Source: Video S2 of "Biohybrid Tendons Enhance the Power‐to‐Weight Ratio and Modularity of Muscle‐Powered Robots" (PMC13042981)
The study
The authors build a muscle–tendon unit (MTU) from a strip of engineered skeletal muscle with a synthetic tough-hydrogel tendon (PVA:PAA on a polyurethane backing) stuck to each end. The muscle is grown from mouse C2C12 myoblasts carrying the light-gated channel ChR2[H134R] and a TdTomato tag, in fibrin/Matrigel. They test how the unit drives flexible skeletons.

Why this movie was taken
It belongs to the tests of stimulation frequency (1, 2 and 4 Hz) with pulses of 470 nm blue light, 20% duty cycle (200, 100 and 50 ms pulses). In these tests the MTU is held taut between a fixed and a mobile pin of a compliant plastic flexure (0.3 N/m). Filmed by phone through a stereoscope under overhead light; no fluorescence readout. A title card gives the frequency (the first reads 1 Hz). No scale bar or clock is seen in the frames supplied; flexure pins are 1000 µm across. Playback speed is not stated.

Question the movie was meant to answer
Does the MTU move in response to light pulses, and does its motion depend on stimulation frequency?

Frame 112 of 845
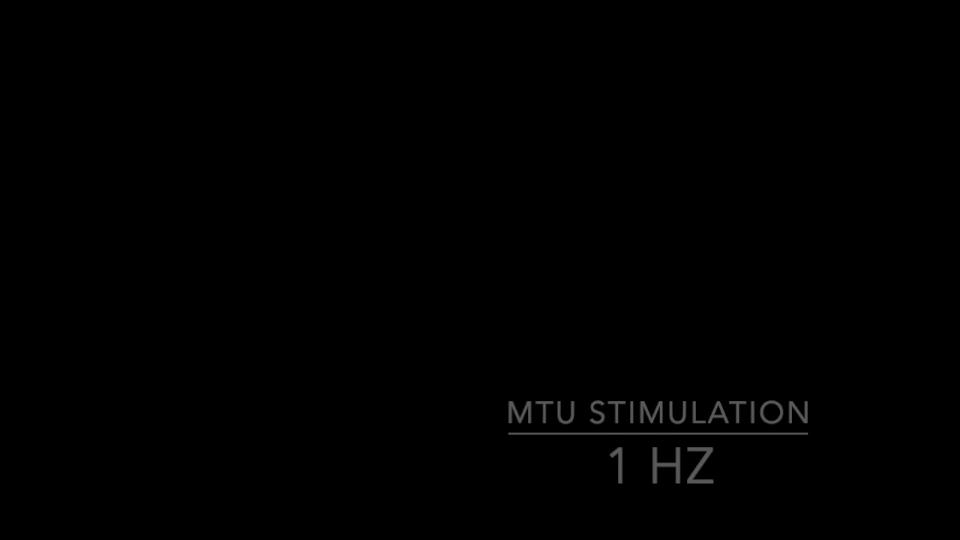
The system is a strip of engineered muscle that pulls on a compliant flexure through a synthetic hydrogel tendon at each end. Its working cells are myotubes, formed when C2C12 myoblasts fuse and mature within the fibrin/Matrigel matrix. From other work, blue light opens ChR2[H134R], letting in cations that depolarize the membrane. That triggers calcium release from the sarcoplasmic reticulum, and calcium binding to troponin lets myosin pull on actin. In the dark the channels close, SERCA pumps calcium back, and the muscle relaxes while the bent flexure helps re-stretch it. The tendons should carry this force to the pins, so the mobile pin's travel reports shortening of the whole unit.

The experiment asks how well this cycle follows the light. At 1 Hz each 200 ms pulse leaves 800 ms for recovery; at 4 Hz a 50 ms pulse leaves only 200 ms. If relaxation is slow, twitches would probably begin to fuse, leaving smaller oscillations on a raised baseline. Shorter pulses might also recruit less contraction, so frequency is not the only variable.

The muscle's state cannot be judged yet: this frame holds only the 1 Hz title card, with no tissue in view, so resting length and any spontaneous twitching remain unknown.

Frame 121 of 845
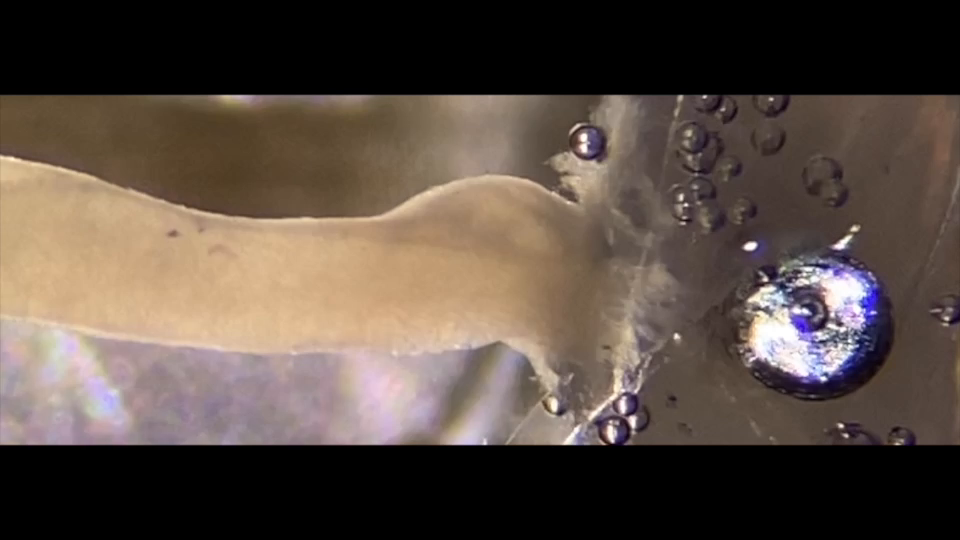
The muscle now comes into view as a compact, continuous strip anchored to its tendon. During culture, C2C12 cells typically pull on and remodel fibrin/Matrigel into a dense tissue, and tension between two anchors tends to align the myotubes lengthwise. The smooth-edged, slimmer midspan fits that history, though individual myotubes cannot be resolved. Judged against the pin, the strip is roughly 0.8 mm wide there. At that size, the best oxygenated and best lit myotubes are probably near the surface, so they may supply much of the force.

Near the tendon the tissue bulges to one side, then meets the clear hydrogel along a ragged junction, with the pin beyond. The bulge may be bunched tissue left by attachment; it need not mark local contraction. The junction looks continuous, but whether it transmits force is untested here.

With only one view of the tissue, neither shortening nor a light response can yet be read, nor whether this pin is the mobile one.

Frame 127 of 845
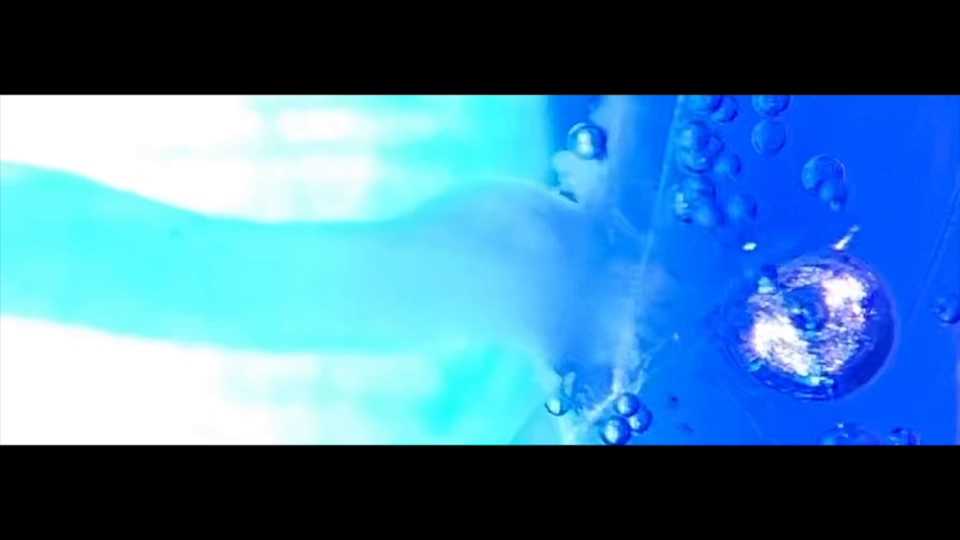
The myotubes are now receiving blue light, visible in this movie for the first time, so their ChR2[H134R] channels should be opening and depolarizing the membrane. No clear pull has reached the pin yet: the pin and the nearby tendon hold their positions, and a dark speck on the muscle midspan barely shifts. The muscle's edges look slightly displaced, but glare from the pulse blurs them, so I would not call that shortening.

The light came on after frame 124, so this view falls early in the illumination. The calcium release and cross-bridge cycling that follow depolarization take time, and force must then take up any slack in the tissue and tendon before it bends the flexure. A delay is therefore plausible, but so is a weak response, or this pin being the fixed one. Before the light, the strip stayed still, with no spontaneous twitch in that brief window.

The midspan looks more strongly lit than the tendon end, so its myotubes may be recruited most.

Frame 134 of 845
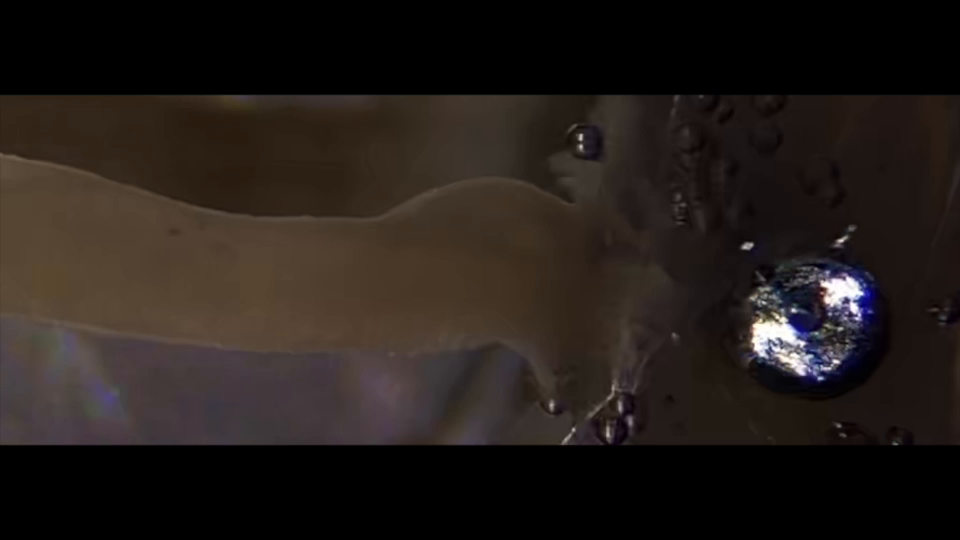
The muscle has probably answered its first light pulse with a small twitch and is already letting go. The pin, the debris beside it and the bubbles at the tendon junction move together toward the muscle by about 30 µm, while the midspan speck slides a few micrometres the opposite way, toward the tendon, and roughly 10 µm sideways. Tissue drawn in from both sides is what shortening between the speck and the tendon would produce, with the tendon carrying force to a pin that is probably the mobile one. A shift of the whole view would carry the speck along with the pin, so it is an unlikely cause, though later pulses must confirm the response.

The displacement is near its peak two frames after the previous view. It then sags slightly while the light is still on, and about a third has been given back by the current dark frame. ChR2[H134R] channels should close within tens of milliseconds, so the pull that remains probably reflects calcium still being cleared by SERCA and cross-bridges still attached. Full relaxation is not yet shown.

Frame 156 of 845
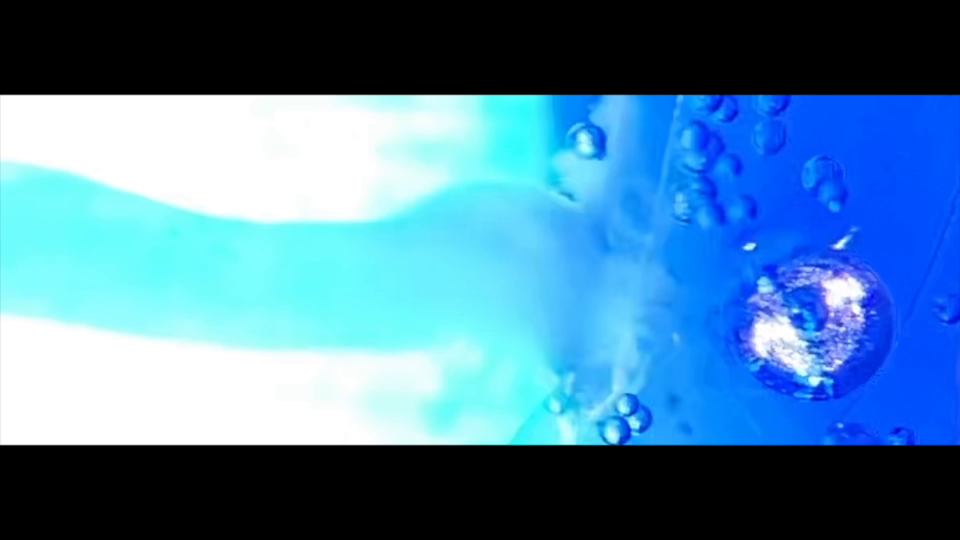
The muscle now finishes its first twitch and relaxes, which supports reading the earlier pull as real contraction. The pin and the bubbles at the tendon junction move back away from the muscle by roughly 20 µm, while the midspan speck slips back the other way by a few micrometres and loses its sideways shift, so a shift of the whole view is unlikely. Recoil is quick, mostly complete within about six frames of darkness, then the unit holds still until the next pulse. SERCA has probably lowered calcium enough for cross-bridges to let go, and the bent flexure re-stretches the tissue; no creep or spontaneous twitch is seen.

The second pulse has just begun, again without clear pin movement, matching the delay after the first. Pulses start about 30 frames apart; if playback is real-time near 30 frames per second, that fits 1 Hz, and relaxation takes very roughly 0.2–0.3 s. The muscle thus rests well before restimulation here, but the 200 ms gap at 4 Hz could be marginal.

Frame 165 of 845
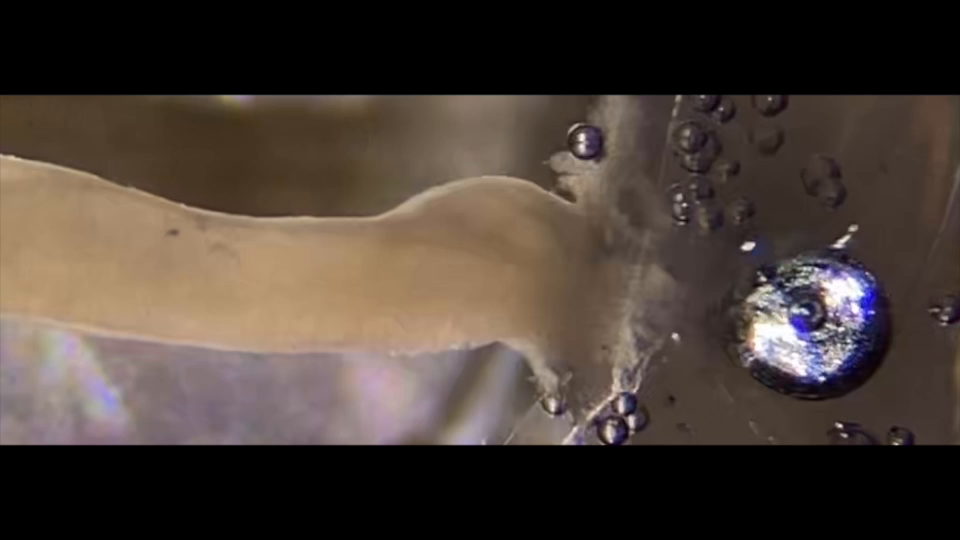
The muscle twitches again with its second pulse, so contraction now repeats with the light. The pin, its debris and the bubbles at the tendon junction are drawn toward the muscle by roughly 30 µm, similar to the first twitch, so one extra stretch-and-recoil cycle brought no obvious fatigue or potentiation. If this is the mobile pin, 0.3 N/m implies about 10 µN of force added above resting tension.

Most of the pull develops within about three frames, then sags by some 4–5 µm while the light is still on. The muscle therefore does not hold its peak through the 200 ms pulse. In mouse soleus carrying ChR2, continuous light likewise gives a peak that declines, because sustained depolarization prevents the repolarization needed for repeated firing (PMC4475236). Partial desensitization of the channels could add to it.

Relaxation quickens close to light-off: the pin has travelled about two-thirds of the way back by the current frame. Channel closure lets the membrane repolarize, while SERCA uptake and cross-bridge detachment probably set this slower return. The junction shows no visible tearing or slip, supporting force transfer through the tendon.

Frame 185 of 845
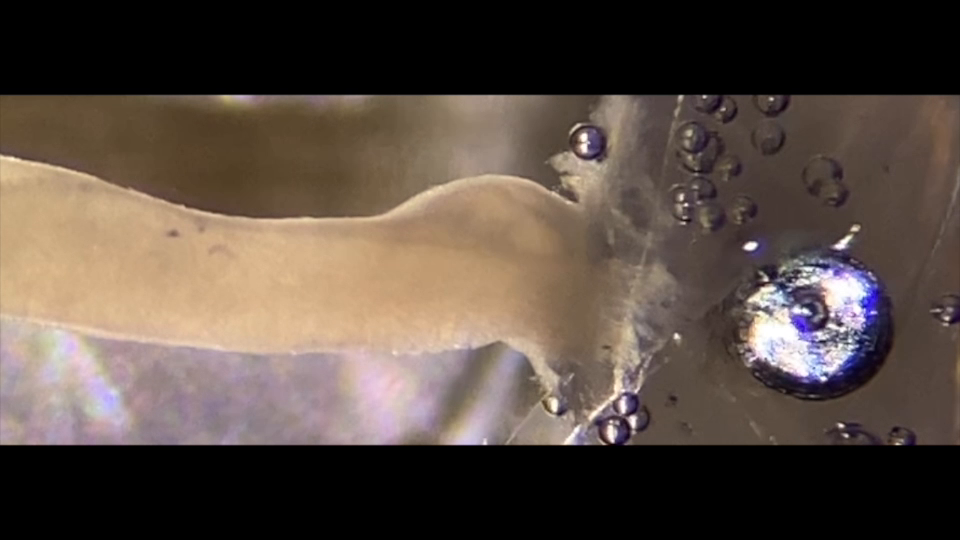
The muscle completes its second relaxation and then rests, with the last recoil taking about 4–6 frames. The pin and the bubbles at the tendon junction travel a further 10 µm or so away from the muscle, while the midspan speck loses the last of a sideways shift of about 10 µm and stays nearly in place along the strip. They then hold position for the remaining 13 frames or so, showing no slow creep, afterpull or spontaneous twitch.

A plateau this flat suggests that SERCA has lowered calcium far enough for most active cross-bridges to detach, leaving the muscle's passive tension balanced against the bent flexure. The junction keeps its shape, so slip is not needed to explain the recoil.

No third pulse is evident yet. If playback is real-time at about 30 frames per second, this rest lasts roughly 0.4 s. At 1 Hz the twitches therefore stay separate, with no visible rise in baseline. Whether recovery still fits the shorter gaps at 2 and 4 Hz remains untested.

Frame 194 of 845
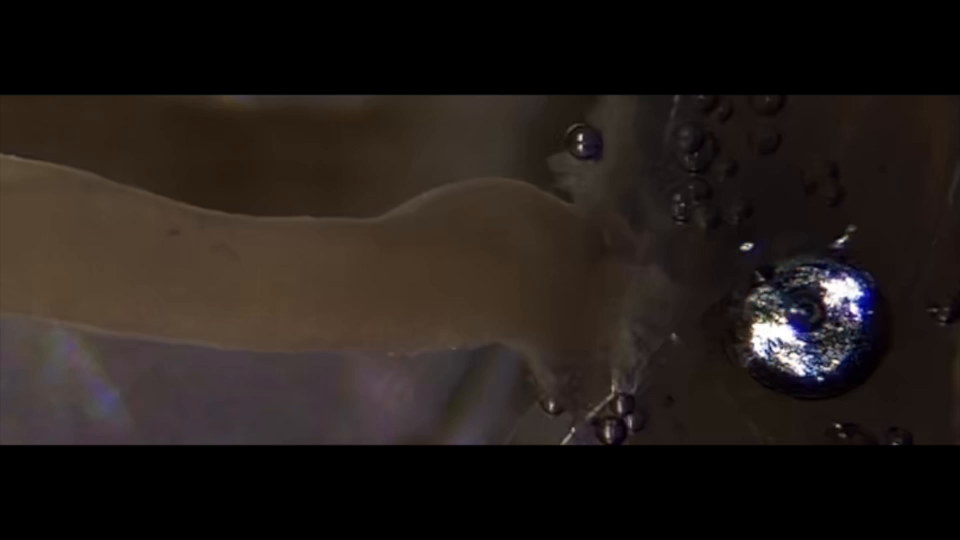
The muscle contracts for a third time and, by the current frame, has already given back about a third of the pull. The pin, its debris and the tendon-junction bubbles are still at rest when the light is first seen. They shift about 30 µm toward the muscle by the next lit view, then sag by roughly 5 µm before the light ends, so the force on the flexure peaks early in the pulse and is not fully held.

The midspan speck moves a few micrometres toward the tendon and about 10 µm sideways, so the net shortening, roughly 1%, lies between midspan and tendon. Within that stretch it is uneven: the bulge next to the tendon travels almost as far as the pin, so most shortening sits between the speck and the start of the bulge. That part also thickens by several micrometres, as muscle of constant volume should. The bulge may hold fewer or less aligned myotubes, or be less well lit; the slight sideways swing suggests the strip also bends as it pulls.

Pulses recur about every 30 frames, with similar travel and no obvious early fatigue.

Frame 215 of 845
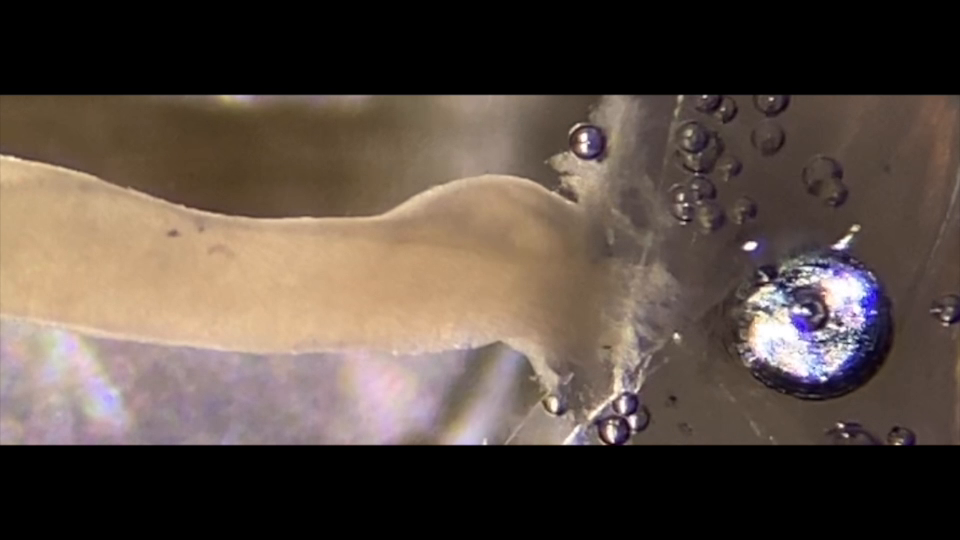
The muscle completes its third relaxation and is back at rest, undoing most or all of the last pull. The pin and the tendon-junction bubbles move together about 20 µm away from the muscle, which, with the third already released, returns them to within a few micrometres of rest. The midspan speck slides back slightly and loses its sideways shift, so the segment that shortened, between midspan and tendon, is also the one that re-lengthens.

Most of the recoil is over within about five frames of light-off; the last 3–4 µm trail off over several more, and the unit then holds still with no spontaneous twitch. Such a full return suggests that calcium is not building up between twitches and that the tendon bond is not slipping. The pace probably reflects calcium removal and cross-bridge detachment, though viscous drag in the tissue and hydrogel could add to it.

If playback is real-time at about 30 frames per second, most recoil takes 0.1–0.2 s. The 200 ms gap at 4 Hz could therefore cut relaxation short, while 2 Hz should leave ample time.

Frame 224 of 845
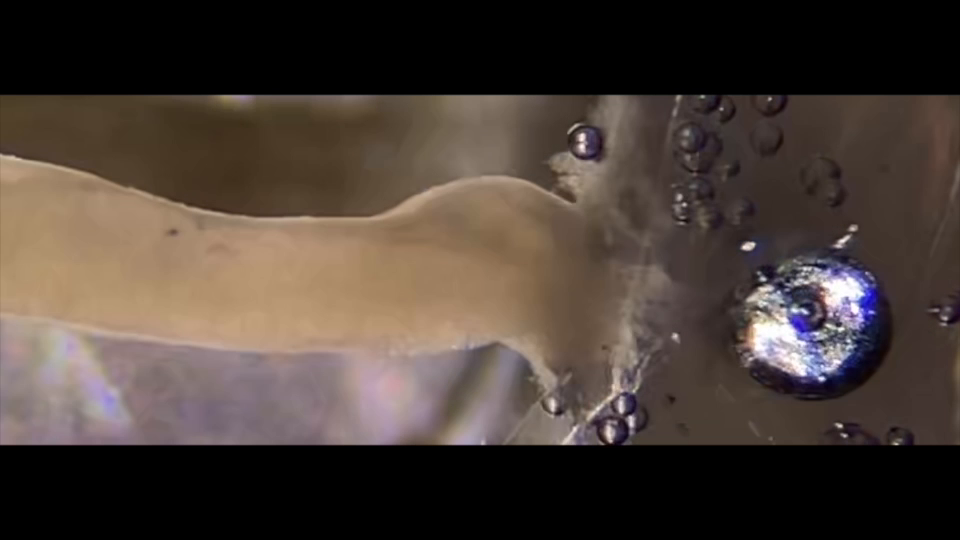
The muscle contracts for a fourth time and has already begun to let go. The pin, its debris and the tendon-junction bubbles are still at rest when light is first seen, then move about 30 µm toward the muscle by the next view and sag a few micrometres before the light ends. By the current frame they have recovered about two-thirds of that travel. The midspan speck again moves only a few micrometres along the strip, and about 10 µm sideways. Four similar twitches suggest that each pulse recruits much the same set of myotubes and that calcium stores refill between pulses.

The pulses themselves can serve as a clock: light fills about 6 of every 30 frames, matching the 20% duty cycle, so at the stated 1 Hz one frame is about 33 ms. The pull therefore develops within roughly 130 ms of light onset. A 50 ms pulse at 4 Hz could end before ChR2-driven activation reaches its peak, so smaller twitches there might reflect brief drive as well as incomplete relaxation.

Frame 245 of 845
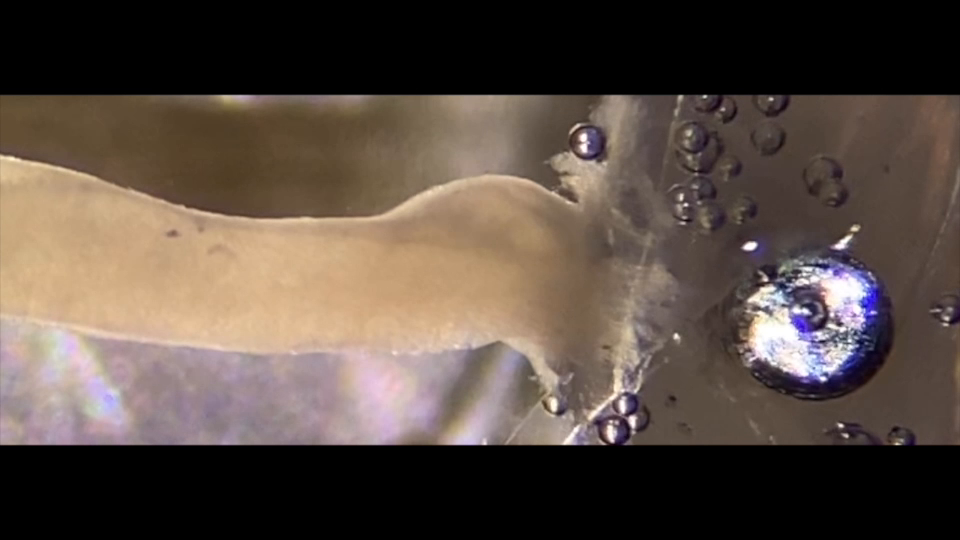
The muscle finishes relaxing from its fourth twitch and rests, so the 1 Hz cycle still closes fully. The tendon-junction bubbles and the pin move a last 10–15 µm or so away from the muscle, mostly by the next view and finished within about seven frames, roughly 0.23 s at the pulse-derived clock. They then hold for about 14 frames, and the midspan speck stays in place along the strip. No spontaneous twitch or fifth pulse is seen.

Slow viscoelastic give in the tendon or fibrin matrix would probably show as continuing drift. None is visible, though a few micrometres would escape detection, so any such give is small beside the elastic recoil driven by the flexure.

I earlier took full return as a sign that calcium does not build up; that is too strong, because calcium can stay slightly raised below the level that holds cross-bridges. Such a residue would matter more at 4 Hz, where the next pulse comes sooner.

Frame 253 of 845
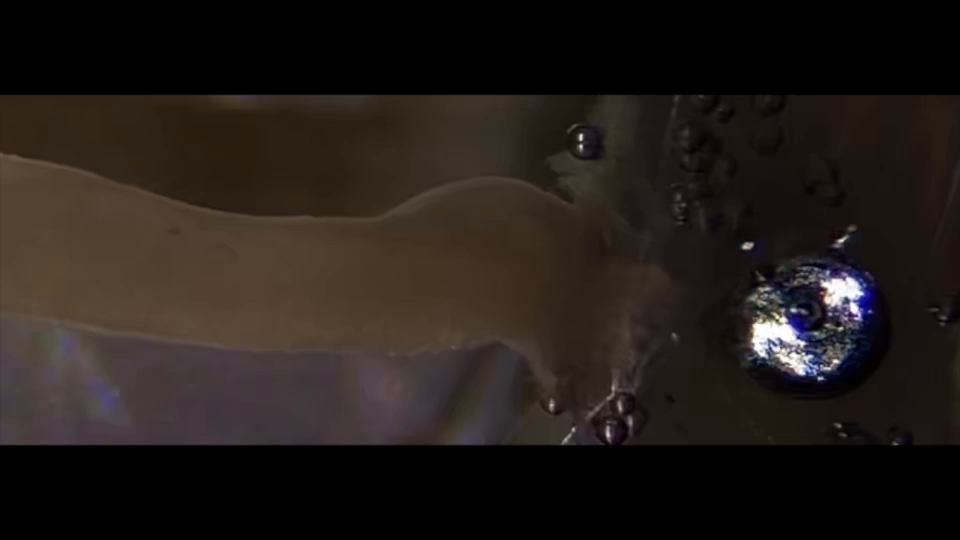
The muscle makes its fifth twitch and is already relaxing, so the response still follows every light pulse. The pin, its debris and the tendon-junction bubbles are still at rest as the light comes on, are drawn nearly 30 µm toward the muscle two frames later, and have recovered roughly 40% of that by the current frame, just after the light ends. The midspan speck shifts about 10 µm the other way, toward the tendon, and as much again sideways, so the tissue between midspan and tendon is shortened from both sides.

The timing matches the fourth pulse: at the pulse-derived clock most of the pull develops within roughly 100–130 ms of light onset. Channel opening, calcium release, cross-bridge force and take-up of any slack all fit within that time. A 50 ms pulse could still end before the peak, though calcium already released might carry the twitch further in the dark. Similar travel across five pulses shows no obvious fatigue, and the tendon junction keeps its shape under load.

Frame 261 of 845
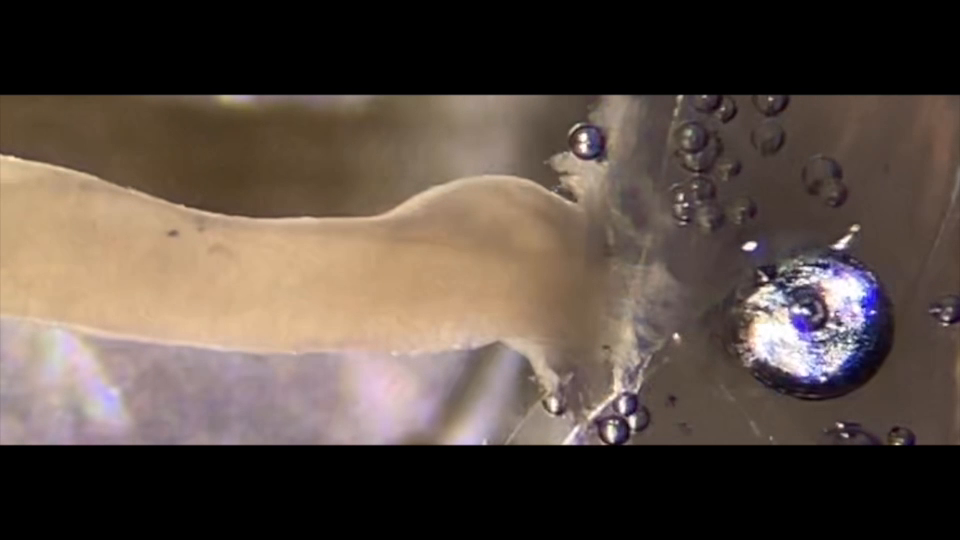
The muscle finishes relaxing from its fifth twitch and is back at rest, so the 1 Hz cycle closes fully once more. The pin, its debris and the tendon-junction bubbles move together a last 10–20 µm or so away from the muscle, while the midspan speck slips back about 10 µm the opposite way and loses its sideways shift. The myotubes between midspan and tendon are therefore still the net re-lengthening segment.

Much of this recovery is over within about four frames of the previous view, roughly 130 ms at the pulse-derived clock, with perhaps a few micrometres more over the next four. Such a slowing tail is near the limit of measurement, but would fit the last cross-bridges detaching as SERCA lowers calcium, or viscous drag as the flexure's recoil force fades.

The junction regains its resting shape and no spontaneous twitch appears, so these five cycles show no obvious fatigue or bond slip.

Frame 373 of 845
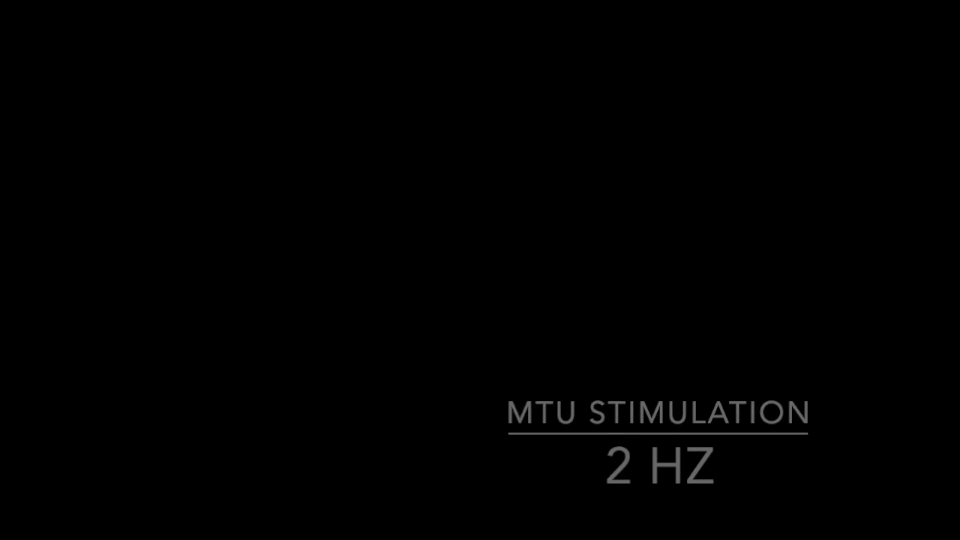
The muscle is out of view here: the 1 Hz test has ended and a title card announces 2 Hz. Nothing new is learned about its state, and the pause on screen need not equal its real rest between tests.

At 2 Hz each 100 ms pulse is followed by 400 ms of darkness. The 1 Hz twitches pulled in within about 100–130 ms and recoiled mostly within 0.1–0.2 s, so the myotubes should still have time to relax between pulses. The shorter pulse ends about when the 1 Hz pull was near its peak, so peak travel may be similar or slightly smaller, without the sagging, part-held phase that the rest of the 200 ms pulse produced.

Two outcomes would point to different limits. A smaller pull from an unchanged resting position would suggest briefer ChR2[H134R] drive, or fatigue if it worsens over pulses; a pin that stays drawn in between pulses would suggest incomplete calcium removal or cross-bridge detachment.

